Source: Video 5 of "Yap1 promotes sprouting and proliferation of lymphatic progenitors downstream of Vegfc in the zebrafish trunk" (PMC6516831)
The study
The authors use zebrafish yap1 mutants, reporters of YAP activity, cell transplantation and live imaging to test what Yap1, an effector of the Hippo pathway, does in early development of the trunk lymphatic vasculature, and how it relates to the growth factor Vegfc.

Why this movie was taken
It is one of three matching time-lapses (one sibling control, two mutants) made to look at cell behaviour. This one shows a maternal-zygotic yap1 mw48 mutant ("mutant 1"), lacking both maternally supplied and embryonic Yap1. Green: nuclei of all endothelial cells (fli1a:nEGFP). Red: venous and lymphatic endothelium (lyve1b:DsRed2). Single panel, confocal maximum projection of the trunk of an immobilised, laterally mounted embryo. Labels mark the dorsal aorta (DA) and the posterior cardinal vein (PCV). Filmed from 32 to 65 hours post fertilisation; the printed clock (h:min) runs from 00:00 to 32:48, with about 98 distinct frames, so roughly 20 min apart. Scale bar 25 µm.

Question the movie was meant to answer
How do endothelial cells of the posterior cardinal vein and the trunk vessels behave over this period in an embryo without Yap1?

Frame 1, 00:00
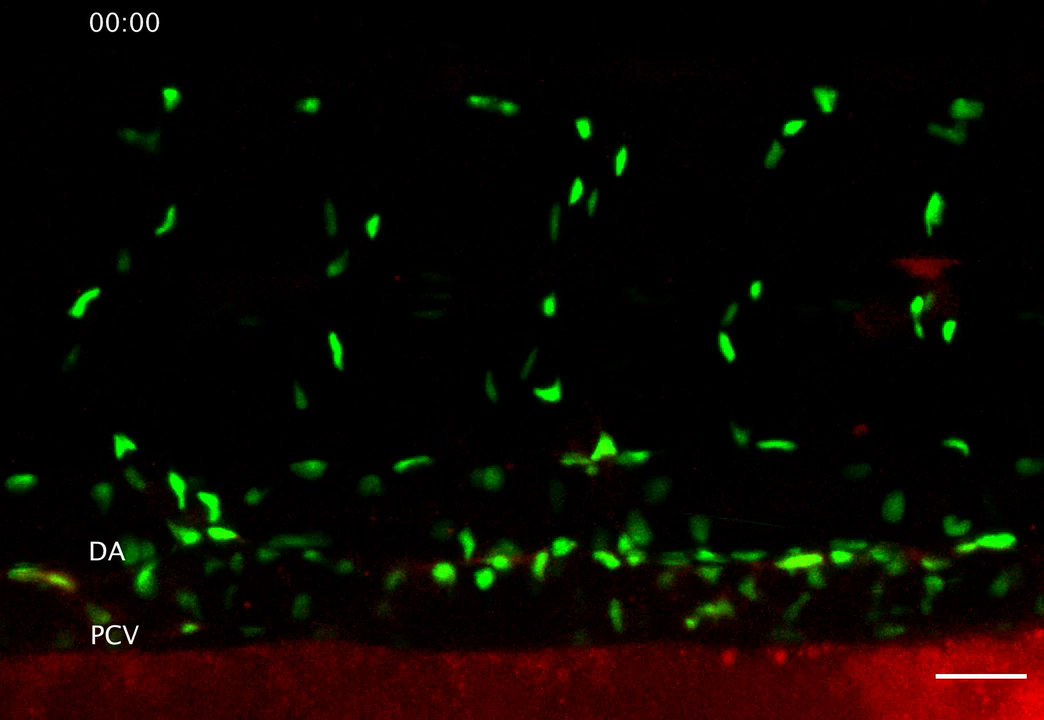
The trunk endothelium is at the start of venous sprouting. Arterial intersegmental vessels have already grown out of the dorsal aorta: fli1a:nEGFP nuclei climb in segmental columns from its roof to a dorsal row, where the longitudinal anastomotic vessel forms. Below the aorta, the cardinal vein lies against the yolk, whose red signal is probably autofluorescence. Nuclei crowd where the aortic floor meets the venous roof, and several there also carry faint lyve1b:DsRed2, marking venous identity.

In wild-type embryos, Vegfc acting through Flt4 draws cells from the dorsal side of the vein from about this stage. Some sprouts join intersegmental arteries and convert them to veins. Others settle at the horizontal myoseptum as parachordal lymphatic precursors, which later migrate along arteries to build the thoracic duct and other trunk lymphatics. The movie asks which of these steps endothelial cells can complete without maternal or embryonic Yap1.

So far, primary angiogenesis has evidently gone ahead without Yap1. A bright nuclear cluster beside the aorta in one segment, and a weakly DsRed2-positive cell at its roof in another, may be early venous sprouts, though one frame cannot show their origin. No DsRed2-positive chain of precursors is evident at the myoseptum, as expected this early.

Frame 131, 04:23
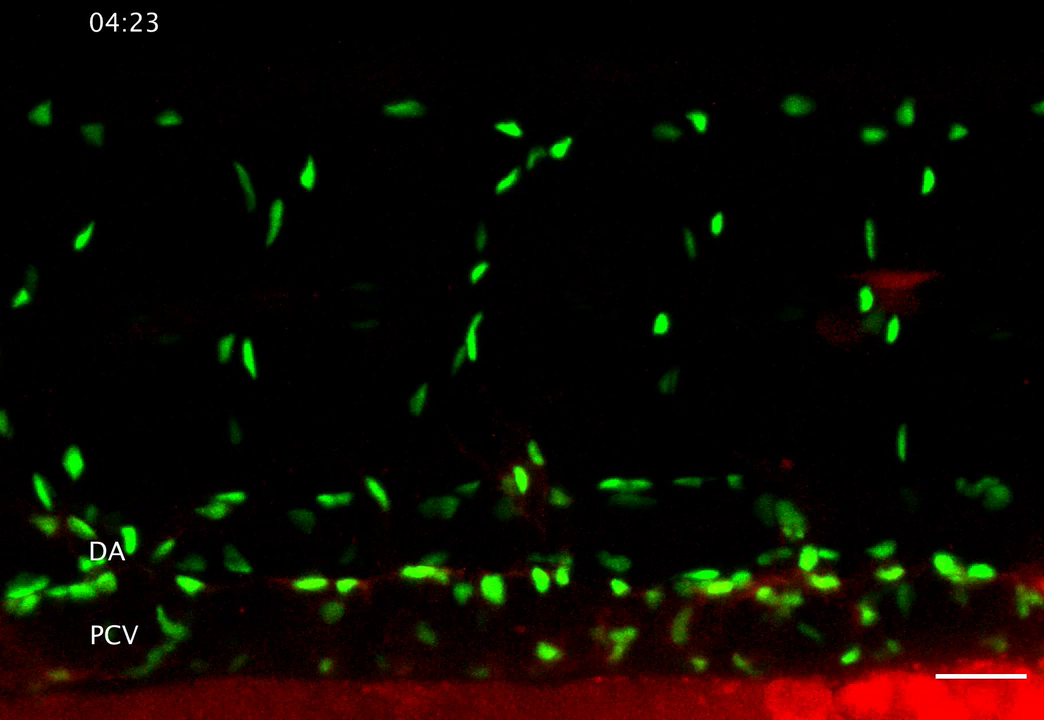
A venous sprout now looks likely beside the base of one intersegmental artery, so the earlier suspicion about the DsRed2-positive cell at the aortic roof gains support. By 01:21 its bright nucleus gives way to several smaller ones, probably through division, though sampling is too coarse to show mitosis. One nucleus shifts about 10 µm above the aortic roof by 02:01. Faint lyve1b:DsRed2 then outlines fine processes reaching up toward the artery and down toward the vein. The nuclei afterwards change places with little net ascent, as if the cells are probing before committing, though slow advance without Yap1 is equally possible.

Along the venous roof, DsRed2 becomes more evident around crowded nuclei, fitting continued lyve1b expression and reporter build-up. The anterior cluster beside the aorta also contains weakly DsRed2-positive cells, so it may be a second sprout. No DsRed2-positive precursor chain is evident at the myoseptum. Sprouting thus appears able to start without Yap1; its outcome remains open.

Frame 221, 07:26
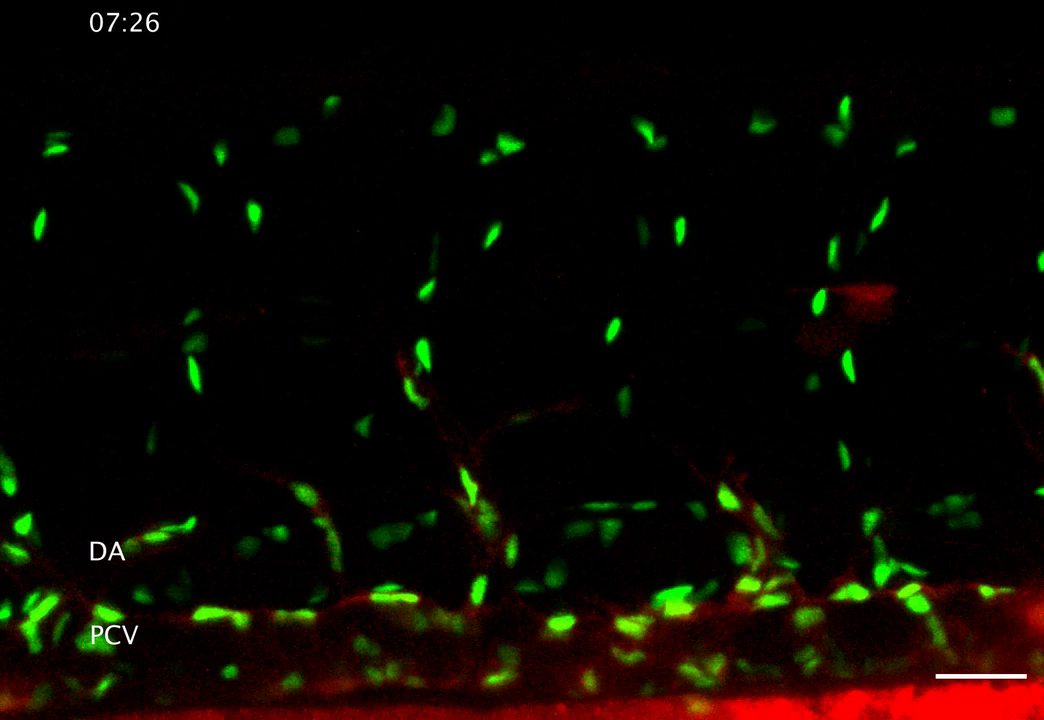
Venous sprouting has moved from probing to invasion, and in several segments at once. In the sprout followed so far, the nuclei stay clustered at the aortic roof until about 07:06, while a lyve1b:DsRed2-positive process extends to the intersegmental artery and a second arches toward the neighbouring segment. By 07:26 a DsRed2-associated nucleus lies against the artery, near the myoseptum, and a thin nucleus, just entering the base of the arch at 07:06, lies within the arching process. So the processes explored first and the cell bodies followed; the leader probably covered about 25 µm within one 20-minute interval. Behind them, a nucleus rises from the venous roof from about 05:24 and another follows, so the vein is still supplying cells.

Chains of DsRed2-positive cells now flank the aorta in both adjacent segments. At the posterior edge, a further sprout comes into view from about 06:00 and already lies against an artery at 07:06, as advanced as any.

The earlier stall therefore looks more like a pause than an inability to advance, and Yap1 is not needed for cells to leave the vein. Whether the leading cells will join the arteries or become parachordal precursors is undecided, as nuclei cannot show a shared lumen.

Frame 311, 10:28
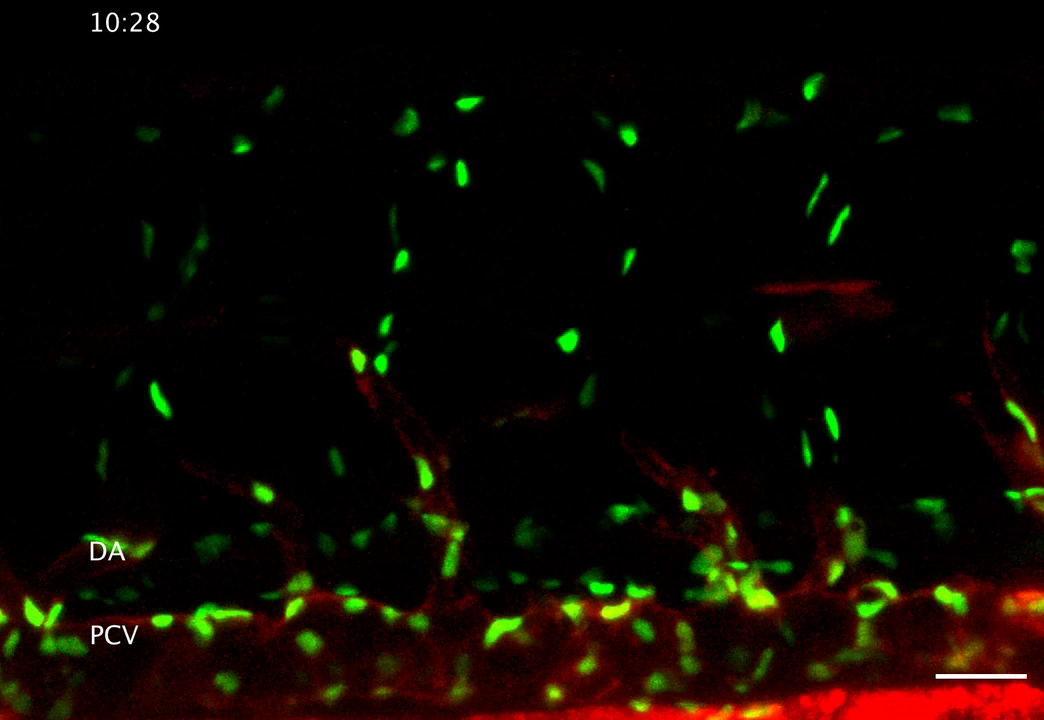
The sprouts are now gaining recruits more than height, and one leader tries a turn and gives it up. In the sprout followed so far, the leading lyve1b:DsRed2-positive cell climbs until about 08:27, draws level with an arterial nucleus about 40 µm above the aortic roof, then holds there. From about 08:47 it sends a thin horizontal process anteriorly, roughly 14 µm long at 09:28 and mostly faded by 10:28. It lies at about the height of the myoseptum, so the cell may have begun the lateral turn that parachordal precursors make in wild type, without following through.

Between 09:28 and 10:28 the arterial neighbour turns diffuse and gives way to two smaller nuclei: probably a division, with nEGFP spilling out in mitosis. Behind the leader, the nucleus that left the vein rises about 15 µm to join the cluster beside the aorta.

The arching process is cut off from its sprout by 08:27, leaving an isolated cell near the next artery, unless the link merely became too thin to detect.

In the next posterior sprout, protrusions fan out about 20 µm ahead of nearly stationary nuclei, supporting the process-first order. The anterior leader barely advances. Without Yap1, venous cells still protrude and migrate, but whether the leader's halt means connection, precursor fate or stalling remains open.

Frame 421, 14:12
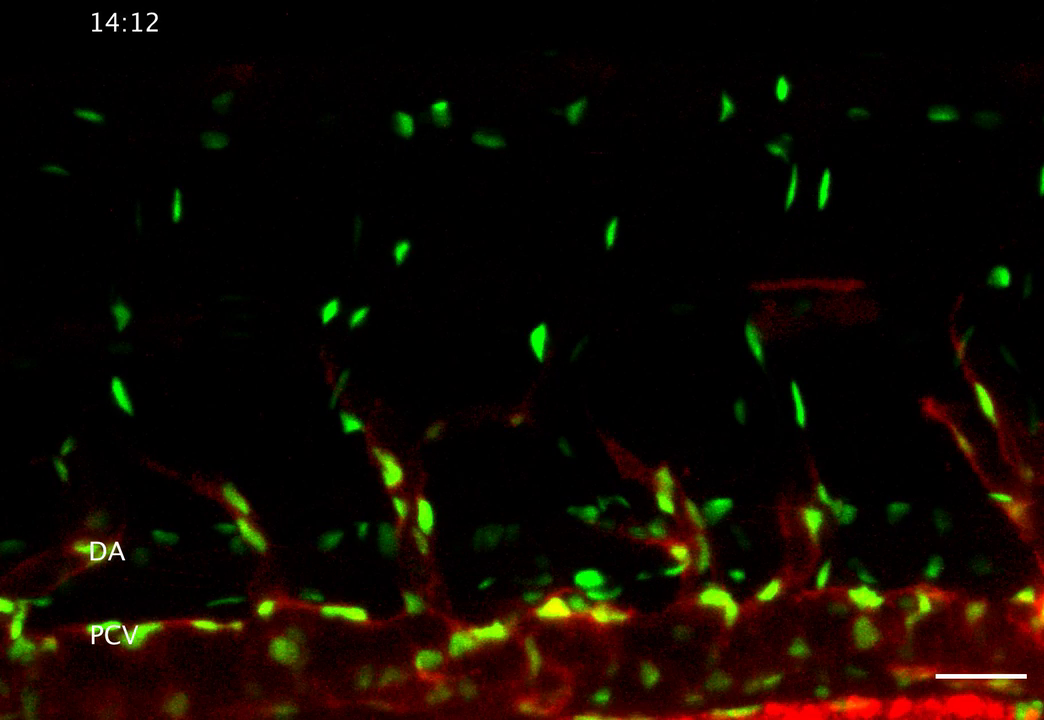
Venous cells are now filling in and remodelling their sprouts rather than climbing. In the sprout followed so far, the leader gives up its position in two steps: its nucleus slides about 16 µm back toward the aorta by 12:10, then after 13:31 drops again, probably merging with its followers some 30 µm below its 10:28 height. An arterial nucleus meanwhile slides about 12 µm ventrally to take the place it left. A fine lyve1b:DsRed2-positive process stays along the artery throughout. Holding the process while the nucleus retreats suggests an adhesive, perhaps vascular, connection. Paired DsRed2-positive edges at the sprout's base hint at a lumen, but blood flow is not visible. Near 13:31 a follower turns long and diffuse, then gives way to two nuclei, probably by division.

The arching cell probably divides too, because its single nucleus gives way by 10:50 to two, about 13 µm apart. A thin strand joins it to the sprout from 12:51, so the earlier link was probably only too faint to see. It also reaches up the next artery.

A follower closes up behind the anterior leader, and the most posterior sprout gains a thick, nucleated side branch. The straight DsRed2-channel bar near the myoseptum carries no clear endothelial nucleus and is probably muscle, so precursor settlement remains unshown.

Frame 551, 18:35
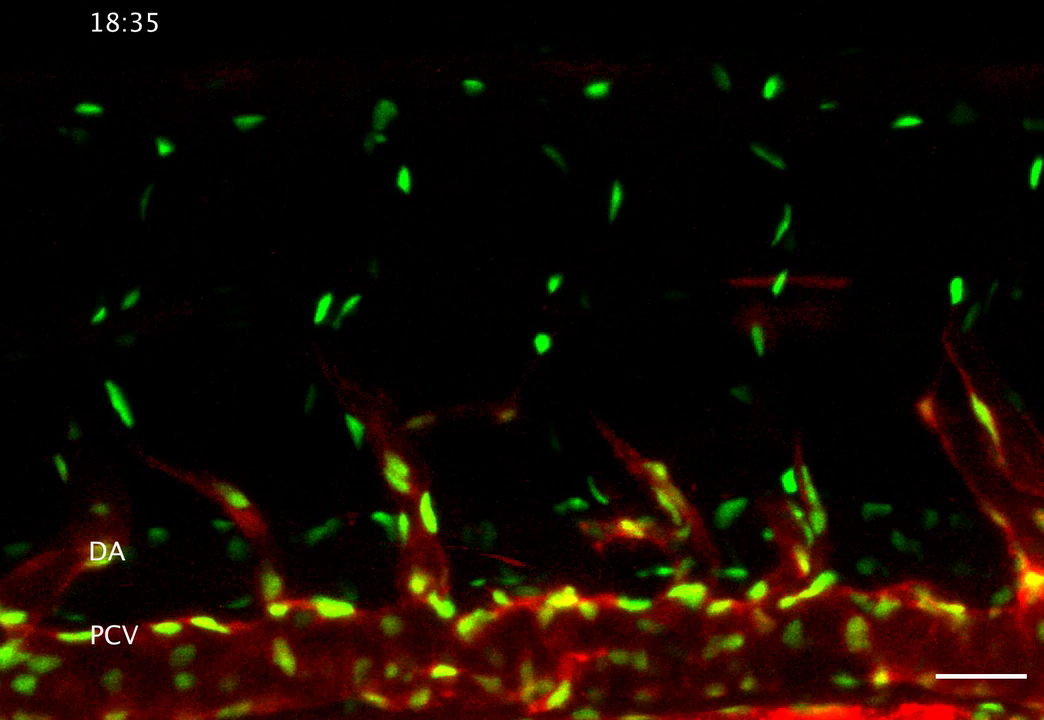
The venous sprouts are consolidating into vessel-like links, with little further advance, while one artery loses cells. In the sprout followed longest, the base becomes a broad trunk edged by lyve1b:DsRed2, and its thin process along the artery thickens into a wedge by about 16:13. This strengthens the case for a venous intersegmental connection, although a lumen shared with the artery remains unproven. The arching cells hold their bridge.

In the next posterior sprout, a nucleus enters a side arm beside the aorta, again behind the protrusion, while the main tip barely moves. The segment behind it changes more. Its venous process had reached the artery, but between 16:14 and 16:34 the two arterial nuclei just above vanish together, leaving nearly 50 µm without a bright nucleus. Other nuclei stay visible, so focus is an unlikely cause. The cells may have died, retracted or slid into the sprout, where a DsRed2-negative nucleus is distinct by 18:15.

The nucleus above the arch rounds up by 15:33 and two lie there by 16:13, so loss of Yap1 has not simply halted endothelial division.

No DsRed2-positive precursor has clearly settled at the myoseptum by about 50.5 hpf. In the matching sibling, precursors arrive there from about 39–40 hpf and form a nearly continuous line by about 48 hpf, so this points toward delay or failure.

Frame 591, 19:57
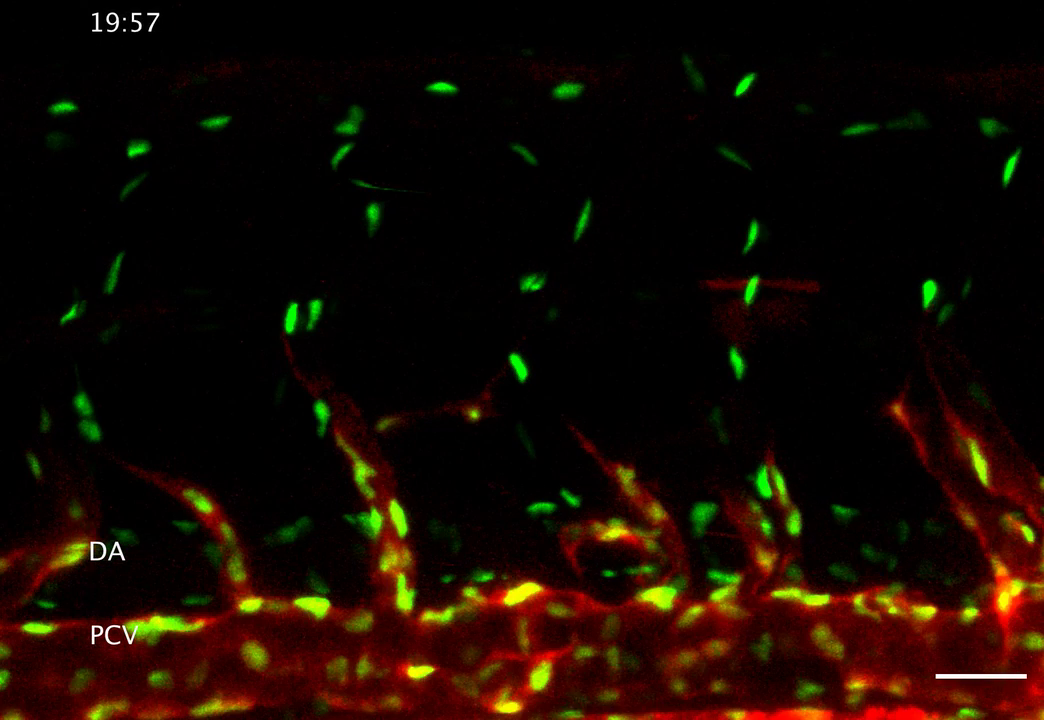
Venous cells are again redistributing within the sprouts, and one side branch changes course. In the next posterior sprout, the side arm's tip starts bending by 18:56 and hooks ventrally by 19:16, extending about 8–10 µm toward the vein while the main tip stays put. These cells probably still turn and explore beside the aorta, but a connection back to the vein is not shown.

In the sprout followed longest, the upper nucleus resolves into two by 19:16, through division or separation of overlapping cells. One then stretches several micrometres up the process, and nuclei at the base also rise, reversing some of the earlier retreat. The arching cells keep their bridge as an arterial nucleus slides ventrally toward them.

In the most anterior artery, a nucleus turns diffuse at 19:16–19:36 and gives way to two by 19:57, supporting continued arterial division without Yap1. At about 52 hpf, no DsRed2-positive precursor has settled at the myoseptum.

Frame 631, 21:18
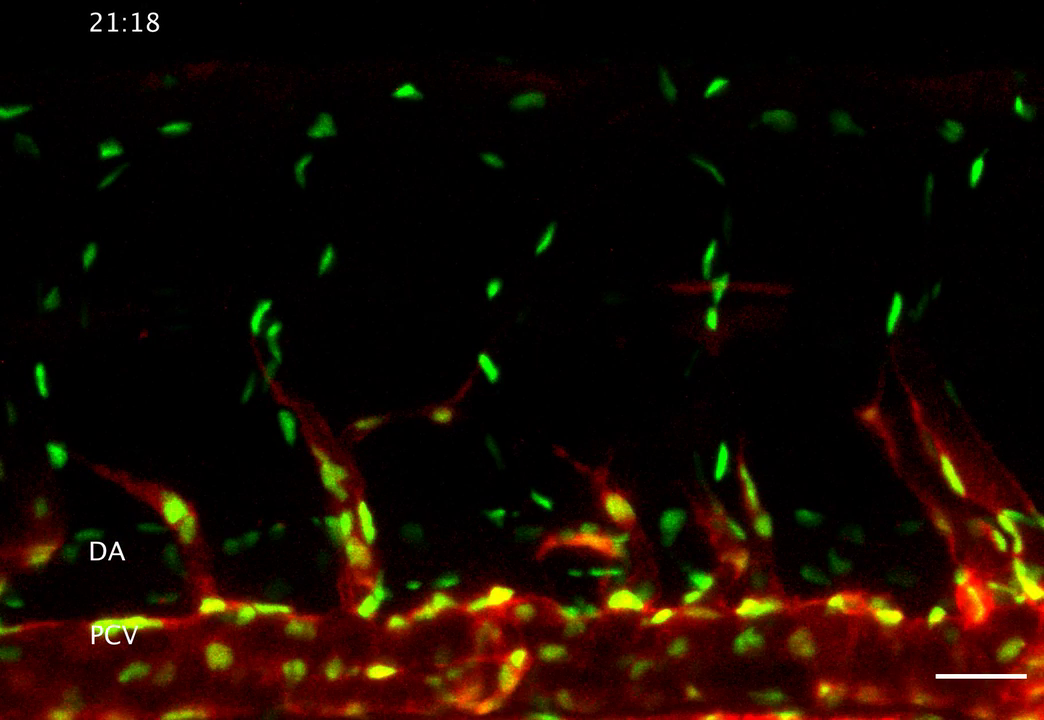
The venous sprouts keep remodelling at their ends, while arterial cells move toward them. In the sprout followed longest, a third arterial nucleus emerges below the pair near the myoseptum by 20:37, after division or overlap. By 21:18 the lower nuclei are strung along the lyve1b:DsRed2-positive process. In the anterior segment, one arterial nucleus likewise slides about 6 µm ventrally to the sprout tip, as the sprout's own nuclei crowd upward. Contact between vein and artery is thus growing, but the direction argues against a simple venous takeover: in wild type, cells of future veins move dorsally, whereas those of arteries stay or shift slightly ventrally (PMC6737902).

The next posterior sprout instead draws back: its main tip retracts about 7 µm and forks, and the side arm's ventral hook shortens into a blunt band. That weakens the idea that the arm was heading back to the vein; exploration is likelier.

Without Yap1, motility and protrusion thus persist. Nuclei gathering at the myoseptal bar, one rising roughly 10 µm after 20:57, lack DsRed2 and look arterial. By about 53 hpf, still no DsRed2-positive precursor has settled there.

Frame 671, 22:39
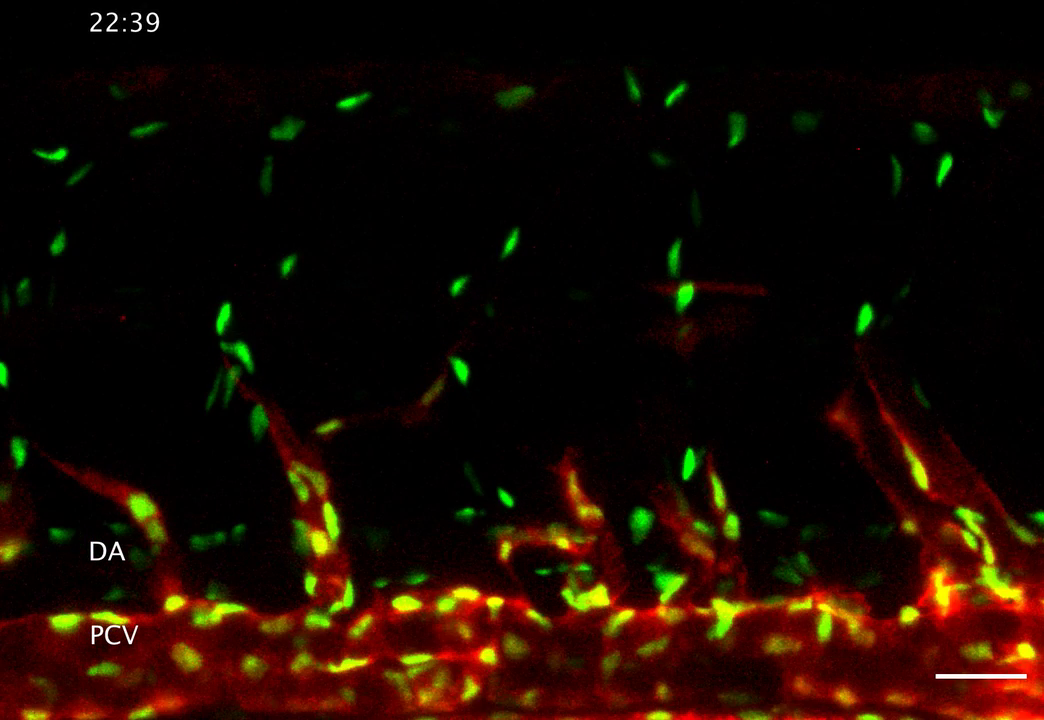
The side arm of the next posterior sprout now turns back toward the vein. Its lyve1b:DsRed2-positive tip re-forms a hook by 21:38, then sends a thin process ventrally that appears to reach the venous roof by 22:19 and is still there at 22:39. I had judged random exploration likelier; this sustained, roughly 15 µm extension revives a return to the vein, although contact in projection does not prove a junction or lumen. By 22:39 a nucleus lies at the bend, again behind the protrusion. On the main tip, the fork resolves into one upright protrusion and the leading nucleus stretches into it, so retraction has given way to probable renewed advance.

In the arch, the outer nucleus travels about 8 µm from the bend into the limb along the next artery, with the bridge behind it thin but intact. Without Yap1, cells still migrate along established processes. At nearly 55 hpf, no DsRed2-positive precursor has settled at the myoseptum; the venous cells seem to be building links beside the aorta instead.

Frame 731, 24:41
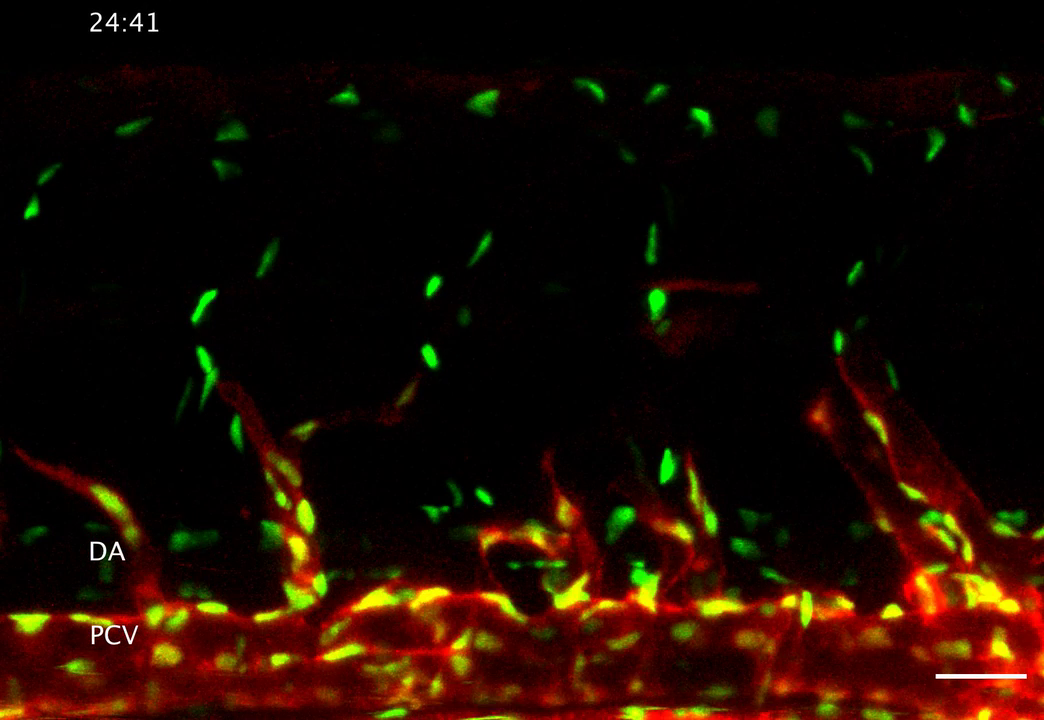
Connections beside the aorta are being strengthened while cell division continues in the most posterior segment. Between 23:20 and 23:40 the arterial nucleus above that sprout dims and gives way to two, which lie about 20 µm apart by 24:41, so it probably divided. Below them, a venous cell divides in the same hour: the nucleus on the lyve1b:DsRed2-positive strand rounds up by 23:00, becomes two diffuse bodies at 23:20 and two compact nuclei from 23:40, one then climbing along the strand. So venous cells still proliferate without Yap1. This strand forms one edge of a broad DsRed2-positive band that narrows toward the artery and has a second edge behind it, as a venous intersegmental vessel with a lumen would; the matching sibling has similar bands.

In the sprout followed longest, the process thickens and its paired DsRed2-positive edges now reach a blunt, loop-like end against the artery. This fits a lumen extending, though no flow is visible. The arching bridge persists.

The neighbouring side arm again outlines a loop toward the venous roof. On its main tip, the leading nucleus falls back about 8 µm while the tip stays put, so my suggestion of renewed advance was wrong.

At nearly 57 hpf, no DsRed2-positive precursor has settled at the myoseptum.

